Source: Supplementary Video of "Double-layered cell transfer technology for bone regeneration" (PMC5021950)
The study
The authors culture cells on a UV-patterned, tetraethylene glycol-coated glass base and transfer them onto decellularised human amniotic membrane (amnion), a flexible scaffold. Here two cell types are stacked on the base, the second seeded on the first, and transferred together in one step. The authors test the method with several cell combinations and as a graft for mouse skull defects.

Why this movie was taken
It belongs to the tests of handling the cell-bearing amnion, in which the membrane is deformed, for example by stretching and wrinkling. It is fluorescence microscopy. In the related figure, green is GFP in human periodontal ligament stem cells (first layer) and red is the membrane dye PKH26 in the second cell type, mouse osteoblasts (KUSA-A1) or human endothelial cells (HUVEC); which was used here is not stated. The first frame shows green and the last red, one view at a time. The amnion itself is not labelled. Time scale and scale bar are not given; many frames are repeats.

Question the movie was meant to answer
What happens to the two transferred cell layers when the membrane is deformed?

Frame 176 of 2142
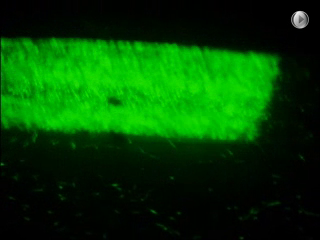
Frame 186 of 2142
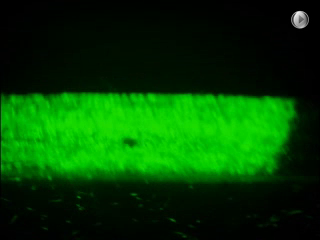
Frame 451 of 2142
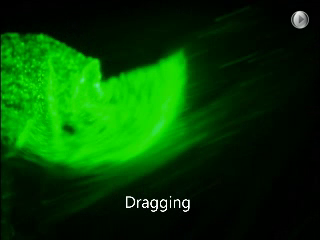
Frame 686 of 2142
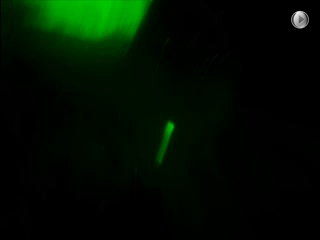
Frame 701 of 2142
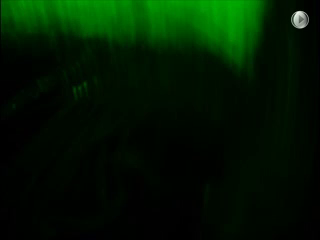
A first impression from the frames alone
The sheets narrow far more than they lengthen, so 'stretching' may mainly squeeze the cells sideways. Seen: rough contact-sheet estimates against relaxed views give a GFP gap-to-end distance longer by about a fifth to a quarter at frame 298, while width at the gap is only slightly over half. For PKH26, frame 1430 is about a tenth longer but about a quarter narrower than frame 1252. Between 2026 and 2086 width rises by about a fifth while length falls by only a few percent. At 1430 both long borders and the narrowed interior clefts are fairly sharp together, which is not what steep tilting would give. My notes put the mismatch down to curling and tilting. Established: collagen-rich membranes, including fetal membranes, can contract laterally much more than an ordinary elastic solid as fibres align and fluid is expelled. Inference: part of the narrowing may be true contraction of the amnion. Cell area would then fall under pull, so the gap would flatten instead of opening, and its failure to spread would be only a weak test of tensile adhesion. A strip folded along one border certainly contributes.

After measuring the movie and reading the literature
Pulling the membrane mostly narrows the cell sheet
In the one cell-covered membrane filmed, pulling with tweezers made the cell sheet look only about 4-12% longer but 18-65% narrower, right through its middle; part of this is probably real sideways shrinkage of the membrane, but folding and tilting add to it and the video cannot say how much.

What cannot be settled comes first. There is no height view, calibrated pull or cell-free membrane, so two-dimensional video cannot separate real shrinkage from tilt or pleating. Everything comes from one specimen and three pulls.

The film is meant to show that two transferred cell layers survive stretching. The supplement identifies periodontal ligament stem cells (green) and dermal fibroblasts (red).

Using the sheet's own cells and clefts as landmarks, I measured lengthening and narrowing; known synthetic stretches were recovered within 0.01. All 20 tabulated green frames and all 12 red frames during pulls narrowed far more than they lengthened. Green was about 7% longer and 35% narrower at 173, and 7% and 49% at 357. Red was about 7% and 30% at 1429, 8% and 47% at 1729. Seven slack reference frames change the numbers but not the pattern. The first reader overstated green lengthening, and the 2026-2086 example is largely a folded strip opening.

Narrowing runs through the interior, with even lengthening, so rolled borders alone do not explain it. The gap looked smaller in 15 of 18 pulled green and 10 of 10 pulled red frames, but larger in three early green frames, 165-173.

Some true contraction is likely. Sharpness across the width is as even as in slack frames in 10 of 13 pulled frames, unlike a single steep tilt, though pleats would pass this test. Amnion is known to contract sideways strongly, with Poisson ratios up to 6 and reversible fluid loss (PMC5714996); frame 1429 gives 4.7-5.6.

Contraction alone is not enough. Focus is uneven at 173, 1729 and 1733. Ratios at 357, 201 and 1729 exceed 6 with every reference, reaching 11.7, and the slope over frames is about 11. At equal length the width differs: 0.71 at 1437 but 0.56 at 1741. Tilt, pleats or slow recovery must add.

For the biology the inference is modest: in this graft, pulling probably crowds cells sideways while lengthening them slightly, so an unopened gap says little about resistance to tension. The authors' claim of retention is not contradicted. Their text and Figs 1-4 and supplementary figures give no strains. The membrane behaviour is known; its transmission to transferred layers is a new case, inferred rather than shown.

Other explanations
1. Tilt or S-shaped bending alone, about 20%. For: uneven focus at 173, 1729 and 1733 (3 of 13); ratios above 6; width not fixed by length; the middle narrowing most at 173, 201 and 357 could be the steepest part of a bent sheet. Against: 10 of 13 pulled frames are as evenly sharp as slack ones, though the focus depth is uncalibrated.
2. Rolled or folded border alone, about 3%. For: an obvious folded strip at 1729 and 2005-2053, open by 2085. Against: interior bands narrow to 0.5-0.7.
3. Fine lengthwise pleats, about 35% as a contributor, untested as to size. For: bright lengthwise lines at 1729, streaks beside the sheet at 297, and falling texture match. Pleats would keep focus even, so the sharpness test does not exclude them.
4. Measurement artefact, under 3%. Synthetic recovery and seven slack references across two channels all give the pattern. GFP nears saturation and many frames are motion-blurred.
5. Delayed fluid flow (hysteresis) rather than changing tilt as the cause of different Ly at equal Lx: possible, about 35%, untested.

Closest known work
Nearest: PMC5714996 (Ehret 2017; opened, passages read). Same: human amnion under uniaxial pull contracts sideways 5-10 times more than an isotropic incompressible solid, Poisson ratios up to 6 across the membranes tested, with fluid efflux and reversible volume loss. Differs: calibrated tests of membrane, not a decellularised graft carrying transferred cell layers.
PMC8940853 (opened, passages): fibre models of collagenous membranes; strong lateral contraction; no transferred cells.
PMC5725820 (opened, passages): same group's review; cells on amnion withstand deformation; no strain.
PMC7966723 and PMC8941416 (not opened, listings): large lateral contraction of skin.
Left as new: only the projected narrowing of two transferred cell layers and their gap during such a pull. I made 9 searches; coverage of amnion mechanics was poor, so absence is weak evidence.

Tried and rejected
Automatic gap detection failed in GFP 209-257 (match about 0.2) and was replaced by seeded positions. Reference 1133 dropped: slack frames read 1.04-1.08 against it. Frames 1577, 1609, 1749, 1829 (match 0.22-0.28) and 1909 (0.48) not used. First sharpness test had unreliable PKH26 edges and included the gap; replaced by a check, which revealed uneven focus at 1729. My first claim that the middle narrows more than both borders holds in three GFP frames but not PKH26, where only the upper edge narrows less. Brightness as a tilt test rejected: both causes raise it and channels near saturation. Off-pattern cells viewed, not measured.

